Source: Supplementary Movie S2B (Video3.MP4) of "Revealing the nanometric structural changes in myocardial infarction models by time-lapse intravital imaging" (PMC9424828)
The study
The authors open the chest of living mice and film heart muscle cells in the beating left ventricle with a two-photon microscope, testing ways of handling heart motion, in healthy and infarcted hearts.

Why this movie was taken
It belongs to the tests of the imaging method. A ring-shaped tissue stabilizer with a coverslip rests on the heart; image capture is not synchronized with the ECG. Red is di-2-anepeq, a membrane dye injected into the tail vein, which stains the outer membranes of heart muscle cells and their transverse (T-) tubules. Single panel, narrow scan (512 × 140 pixels) at 100 Hz, about 10 ms per image; the file repeats many frames. The printed clock runs from 3.793 to 6.183 s. Scale bar 5 µm. The movie legend does not state whether the mouse was healthy.

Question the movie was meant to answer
What can be seen of heart muscle cells and their fine structure over time at this scan speed, with a stabilizer only, and how good are the images?

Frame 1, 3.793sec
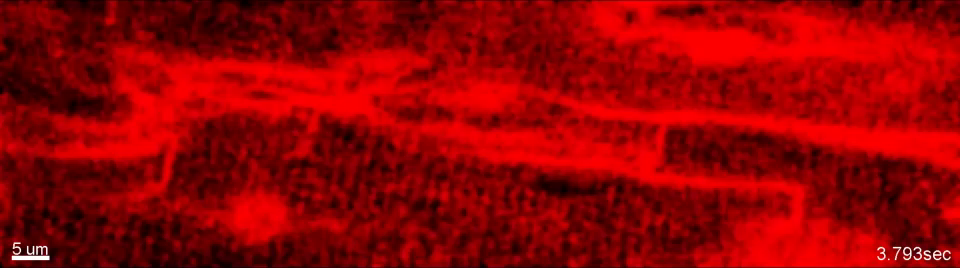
The heart muscle cells here lie side by side along the strip in the living left ventricle. Each is a contractile cylinder wrapped in sarcolemma, and T-tubules dip inward from that membrane near every Z-line, carrying the action potential to calcium-release sites so that sarcomeres throughout the cell shorten together. Intercalated discs join the cells end to end, passing on current and force, and capillaries run between them.

Di-2-anepeq reports where membrane lies in this movie, not calcium or force. The test is whether 10 ms images, ungated and with only a stabilizer, can hold this structure in view while the muscle beats.

At this instant the membranes show no obvious motion distortion: the lateral sarcolemmas are continuous and sharp, and faint cross-striping at roughly 2 µm, clearest in the lower cell, fits T-tubules in register with the sarcomeres. Short transverse membrane segments meet the lateral borders in steps, probably intercalated discs where neighbouring cells abut. The broad, tangled staining in the close-up is probably several membranes crossing the optical section obliquely, perhaps with a capillary wall among them. Such sharpness could suit a quiet phase such as diastole, but one frame without ECG cannot establish that, nor whether this heart is healthy.

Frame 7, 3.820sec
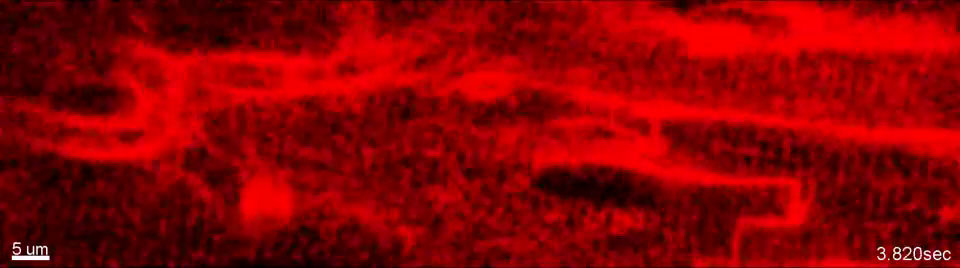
The heart wall has moved through the focal plane, so the scan now cuts the same muscle cells at a slightly different depth. The transverse membranes at one end of the lower cell drop out, while an unstained oval about 15 µm long opens beneath its neighbour's border. Most of this change comes at the start, within about one image, followed by smaller adjustments. The stepped junctions farther along the cells keep nearly the same spacing, so axial displacement explains the view better than sarcomere shortening. Contraction, breathing or recoil against the stabilizer could drive it.

The oval is probably a myocyte nucleus, which excludes the membrane dye, though a capillary lumen is possible. The large step now continues as a staircase, strengthening its reading as an intercalated disc, whose transverse parts couple force between cells. Striations persist beside it, so T-tubule order survives this motion. The abrupt shift weakens my earlier diastole reading: a sharp image need not mean a quiet phase.

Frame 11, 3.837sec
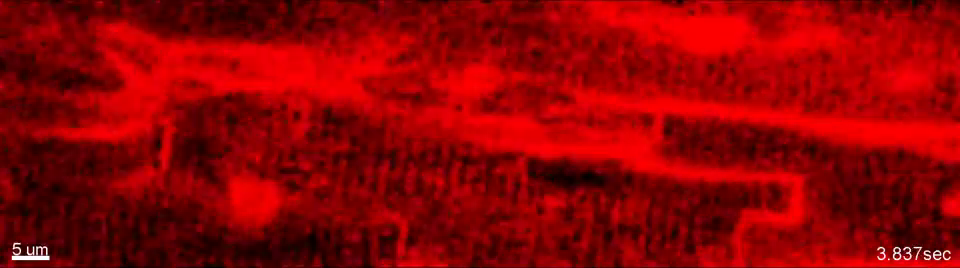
The wall is drifting back through the focal plane, probably toward the depth seen at the start. Transverse membranes at one end of the lower cell, which had dropped out, return in two quick moves with a pause between them. The unstained oval shrinks from about 15 to 10 µm and thins, as expected if the section now grazes the edge of the probable nucleus. A nucleus cannot shrink this much in 17 ms, though a capillary cut obliquely remains possible.

T-tubule striations now run clearly across much of the middle and lower cells, so the membrane network kept its register and had only been out of good focus. The two large stepped junctions hold their spacing, while the round stained body farther along shifts 1 to 2 µm away from them. That is about 2% over some 70 µm: slight lengthening, as in relaxation or passive stretch, or simply tilt. Without an ECG, I cannot choose.

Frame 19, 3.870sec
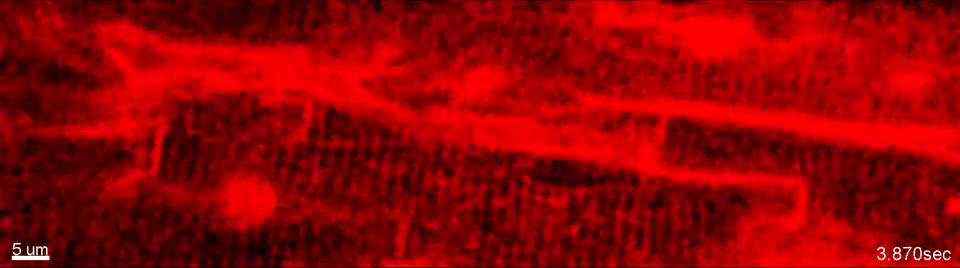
The wall keeps moving through the focal plane in the same direction for about 17 ms, then the muscle cells hold nearly still to the end. As they move, the staircase junction loses its lower steps and a diffuse patch of dye spreads there, probably lateral sarcolemma, or the tissue and vessels between cells, now cut nearly face-on; the transverse parts of a disc would be cut edge-on in this lengthwise section. At the opposite end, a transverse segment tilts and joins the lateral sarcolemma above and an oblique piece below, supporting its reading as a stepped disc. The probable nucleus fades toward striated cytoplasm as the section leaves it.

T-tubule rows are now regular across most of the middle cell, right up to that disc, with no obvious change in spacing. The tilting disc and a nearby transverse membrane move about 2 µm apart over roughly 20 µm, while more distant landmarks separate by only 1–2%. Such uneven shifts suit sloping membranes cut at a new depth, so tilt or depth change now competes with my earlier lengthening reading; this brief interval cannot decide between them.

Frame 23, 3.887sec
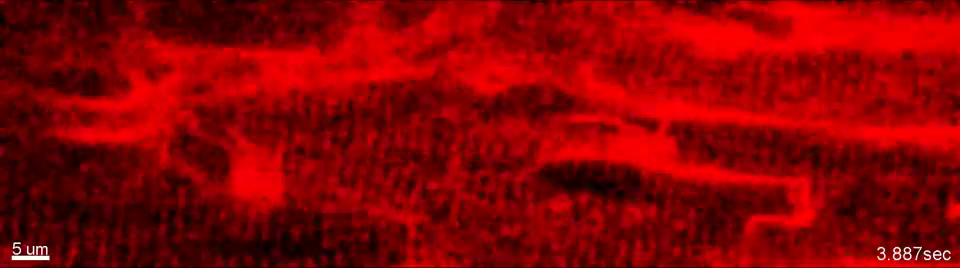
The heart wall starts moving again, and the optical plane probably swings back toward the depth seen at 3.820 s. The probable nucleus reopens to about 13 µm, the lower tread of the staircase disc returns, and transverse membranes at the other end of the cell fade. After a modest first move, the larger change comes between 3.877 and 3.887 s, about one image, so displacement outpaces any membrane remodelling.

The broad sarcolemma band between the middle cells parts, and striated cytoplasm now fills the gap. One myocyte may therefore fork here, with one arm reaching the short transverse disc and the other the large step. Branching is normal in ventricular muscle and lets a cell pass current and force to several neighbours, but a steeply tilted border that stains weakly could mimic it.

The two discs keep their spacing, and T-tubule striations persist without obvious compression, so I still see no clear sarcomere shortening. The round body sits about 1% closer to the step, too little to indicate contraction.

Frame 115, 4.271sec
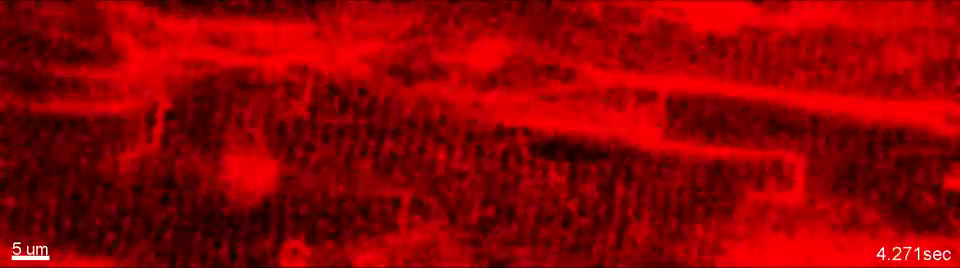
The beating wall keeps carrying the same myocytes through the focal plane, about once every 95 ms, and around 4.0 s it also lengthens them. Between 3.98 and 4.02 s the round body moves about 6 µm away from the large step, some 8% of their 71 µm separation, then returns over about 80 ms. The short disc also moves off by about 1 µm, and T-tubule spacing beside the step rises from about 1.9 to 2.0 µm. The change outlasts a swing from near to far depth, so sarcomeres are probably stretched, not merely cut at a new level. Near 4.18 s the opposite happens: the body comes about 3 µm closer, which could be local shortening. The tissue also slips about 3 µm sideways at 4.0 s and does not return.

Just before this frame, the probable nucleus disappears abruptly (4.211–4.228 s) and the diffuse patch covers the staircase disc. This view holds for some 35 ms, then partly reverses. So brief an excursion suits a heartbeat better than breathing, though no ECG confirms it.

At the opposite end, that far depth resolves two parallel transverse membranes about 2 µm apart, probably treads of an intercalated disc offset by roughly one sarcomere. The band between the middle cells has closed again, so the apparent fork depends on depth. No membrane damage shows.

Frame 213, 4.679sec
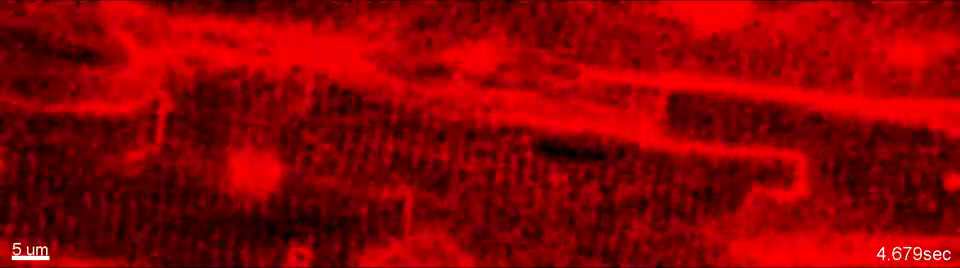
The left ventricular wall lengthens these muscle cells a second time, about 0.38 s after the first. By 4.403 s the round body stands about 6.5 µm (9%) farther from the large step than at rest, T-tubule spacing beside the step is up by about 5%, and both relax over about 70 ms. Just before, at 4.372–4.392 s, the section passes beyond its usual near depth: the large step dissolves into an oblique streak, probably sloping lateral sarcolemma. Near 4.56 s the body instead comes about 2.6 µm closer. This lengthening and local shortening mean the stabilizer does not hold the layer isometric, though forces from the heart and from the ventilator cannot be told apart here.

In the latest excursion, the probable nucleus fades and diffuse dye covers the large stepped disc by 4.622–4.632 s; both changes largely reverse by 4.656 s. One near visit to the next takes about 90 ms, much too fast for breathing, so cardiac motion is the likely driver. Ventilated mice imaged in a similar way had heart rates near 5 Hz (PMC6079295), which would allow two such passes per beat.

At the far point, the opposite disc again resolves into two membranes about 2 µm apart, and a neighbouring transverse membrane gains a foot. Their return supports fixed intercalated-disc architecture, sampled at different depths. The short disc's hooked shape at that depth makes its apparent shift of over 3 µm a matter of slope.

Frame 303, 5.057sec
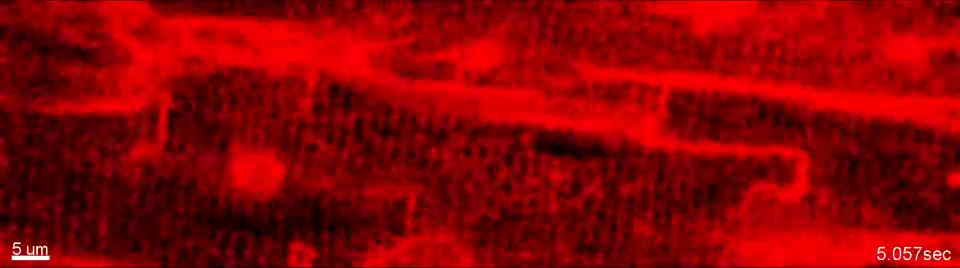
The same myocytes pass through another cycle of about 0.38 s and return with their architecture unchanged. The cycle includes a third lengthening: the round body is about 5.7 µm (8%) farther from the large step at 4.787 s, then settles by 4.867 s. Near 4.94 s it comes about 3 µm closer, so long and short states alternate roughly every 0.15–0.2 s. A trace of transverse membrane now hangs from the middle cell's upper border, so the section probably sits slightly closer to the far depth.

The latest depth swing is fast and uneven. The nucleus is wide, about 16 µm, at 4.963 s, when striations are blurred. It is gone by 4.990 s, the far view holds about 30 ms, and the section then reaches a smaller near excursion at about 5.05 s before the nucleus narrows again at 5.057 s. Near visits thus come about 90 ms apart but differ in size, and a partial opening is a peak of its own rather than an unfinished return. Which phase is systole stays unknown.

The body moves back out by about 3.5 µm from its close position by 4.990 s. Because it was displaced inward first, this is recovery from a short state as much as a stretch. T-tubule spacing beside the step rises during the larger lengthening, so real strain contributes as well as sloping membranes.

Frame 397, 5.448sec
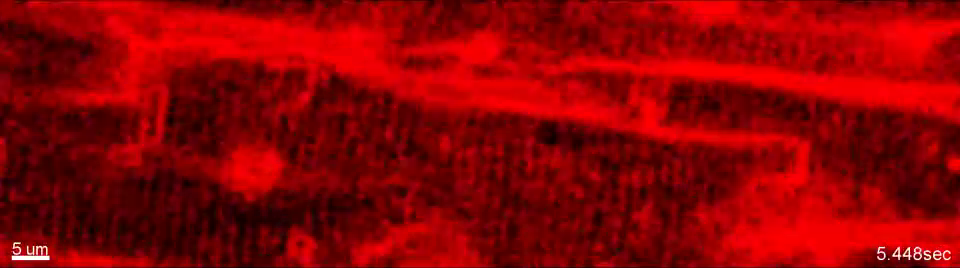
The ventricular wall lengthens the same myocytes a fourth time, and leaves them in the same arrangement. From 5.118 to 5.155 s the round body moves away from the large step, reaching about 4.9 µm (7%) beyond rest; it stays there some 25 ms and is back by about 5.24 s. T-tubule rows stay regular but widen: spacing beside the step rises from about 1.86 to 1.96 µm, as expected if sarcomeres are stretched. The tissue also settles about 2 µm farther sideways during this stretch.

At 5.318–5.341 s the section passes beyond its usual near depth. The large step turns into an oblique streak, and the round body shows an unstained centre with two thin branches. It is therefore more likely a capillary or an interstitial cell in the cleft between myocytes than a folded disc.

The nucleus is then about 18 µm long at 5.358 s, narrows to about 10 µm by 5.391 s, reopens by 5.435 s, and nearly vanishes by 5.448 s, when diffuse dye hides the staircase disc's lower steps. The wall thus makes a small excursion before the large jump. Filling, recoil or contraction could each contribute; without an ECG I cannot assign them.

The opposite disc disappears, returns as one membrane, disappears again and then shows two parallel membranes, supporting a fixed, sloping fold. The apparent fork reopens with the nucleus, so a branch there remains plausible.

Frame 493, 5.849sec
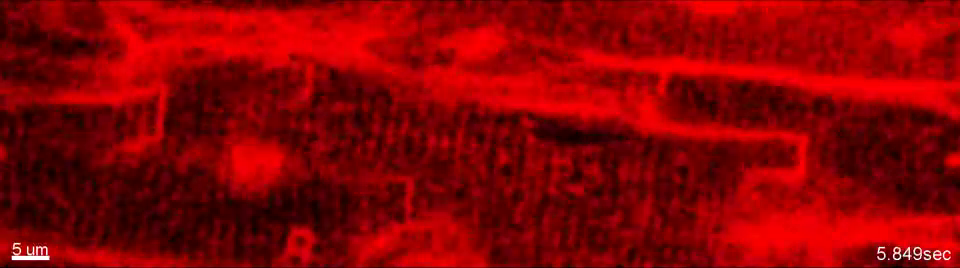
The ventricular wall goes through another long and short state in 0.4 s, and the same myocytes return, still joined at the same stepped discs. The fifth lengthening runs from 5.506 s: the round body is about 4.6 µm (6%) farther from the large step at 5.527–5.556 s and returns by 5.61 s. In that span the section travels from near to far depth while the separation holds, so depth alone cannot explain it. At about 5.70 s the body lies about 2.8 µm closer instead. T-tubule rows remain regular, with spacing slightly raised in the long state.

In the latest swing the wall leaves its far depth after 5.769 s and reaches the near one by 5.802 s. It stays there about 25 ms, with the probable nucleus about 16 µm long, and is only partway back at 5.849 s. Some swings through the focal plane are therefore shallow and others deep.

At near depths the round body becomes a sharp-edged block about 7 µm wide, met by thin oblique membranes coming from the lateral border. Such branches suit a capillary junction or an interstitial cell between the myocytes; folded disc membrane remains a less likely alternative. A step about 5 µm tall in the lower cell, absent at the far depth, is probably another disc tread.

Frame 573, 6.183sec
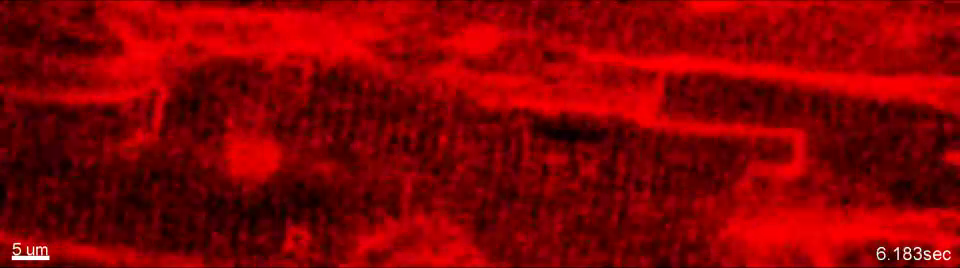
The ventricular wall completes another cycle and leaves the same myocytes joined and apparently intact at the end of the movie. A sixth lengthening begins at about 5.88 s, as the section again passes beyond its usual near depth; by 5.920 s the round body is about 5.4 µm (8%) farther from the large step, and T-tubule spacing beside the step is up from about 1.87 to 1.95 µm. Both relax by about 6.0 s. At 6.091 s the body lies about 3 µm closer. The round body has now moved out six times, about 0.38 s apart.

The probable nucleus is about 16 µm long at 6.093 s, disappears between 6.116 and 6.126 s, and is back to only about 9 µm at 6.183 s. That is again about 90 ms from one near visit to the next, smaller one.

The far depth, held until about 6.160 s, shows two treads of the opposite disc about 2 µm apart. An earlier far visit, near 6.046 s, opens a thin unstained strip, about 12 µm long, inside the middle cell. That strip may be a second nucleus, since most adult mouse ventricular myocytes are binucleate, but brief exposure leaves this uncertain.

Single images therefore resolve discs and T-tubule rows well, and the T-tubule rows register a brief stretch. Because the stabilizer does not hold one depth, and no ECG marks systole, active contraction still cannot be separated from stretch imposed by the moving wall.

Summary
Ventricular muscle cells pass current and force through stepped intercalated discs, while T-tubules carry excitation inward to each row of sarcomeres. Di-2-anepeq outlines this membrane network but reports neither calcium nor force. From 3.793 to 6.183 s, the same myocytes swing through the focal plane about every 95 ms, in large and small excursions. Near depths show the probable nucleus and the staircase disc's lower step (4.271, 6.183 s); far depths hide or shrink them (5.448 s).

The cells also change length. Six times, at about 4.02, 4.40, 4.79, 5.16, 5.54 and 5.92 s, the round body moves 5–6.5 µm (6–9%) away from the large step within about 20–40 ms and returns over roughly 50–80 ms. The short disc moves off roughly in proportion, and T-tubule spacing rises by about 3–6% in two cells beside the step, though not at the far end of the lower cell. Spacing stays raised at both near and far depths, so sarcomeres are probably stretched. About midway between stretches the body usually comes about 3 µm closer, perhaps local shortening. The tissue drifts about 7 µm sideways, mostly in steps at 4.0 and 5.1 s, perhaps by slipping under the stabilizer. No damage is visible.

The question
The movie answers largely yes for structure and partly for function. At about 10 ms per image and with a stabilizer only, single images resolve sarcolemma, stepped junctions and T-tubule rows about 1.9 µm apart, best at 3.870, 4.542 and 5.448 s. The same cells remain recognizable for 2.4 s, and brief changes of a few percent in T-tubule spacing can be measured. Quality is uneven: striations are weak at 3.793 s and blurred at 4.963 s, and the probable nucleus disappears between images about 10 ms apart (6.116–6.126 s). The stabilizer limits motion without fixing depth or length. Cardiac phase, active contraction, health and the stabilizer's own effect remain unknown without ECG, histology and a comparison.

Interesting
1. The full length pattern repeats every 0.38 s, not every 0.19 s: a stretch, then a shorter state. If the heart beats every 190 ms (about 315 per minute, close to the 5 Hz of similarly imaged mice, PMC6079295), every second beat differs. A ventilator near 158 breaths per minute, in step with the heart, could cause this; so could mechanical alternans, or a slow heart beating every 0.38 s. I am confident of the rhythm, not the cause. Recording ECG and airway pressure, then pausing the ventilator, would distinguish these.

2. One disc resolves as two parallel membranes about 2 µm apart (4.542, 5.448 s). They could be treads offset by one sarcomere, or a disc beside its first T-tubule. The recurring pair is certain; its identity is not. Labelling N-cadherin or connexin-43 in a z-stack would distinguish these.

3. The round body, about 7 µm wide, shows thin branches and sometimes an unstained centre (4.408, 5.318 s), while a stained ring about 4 µm wide lies near the lower cell's edge (4.271, 5.448 s). The body is probably a capillary or an interstitial cell between myocytes; the ring could be a capillary branch or an internal vacuole. Confidence is low. A fluorescent plasma dextran and a z-stack would show which are perfused vessels.

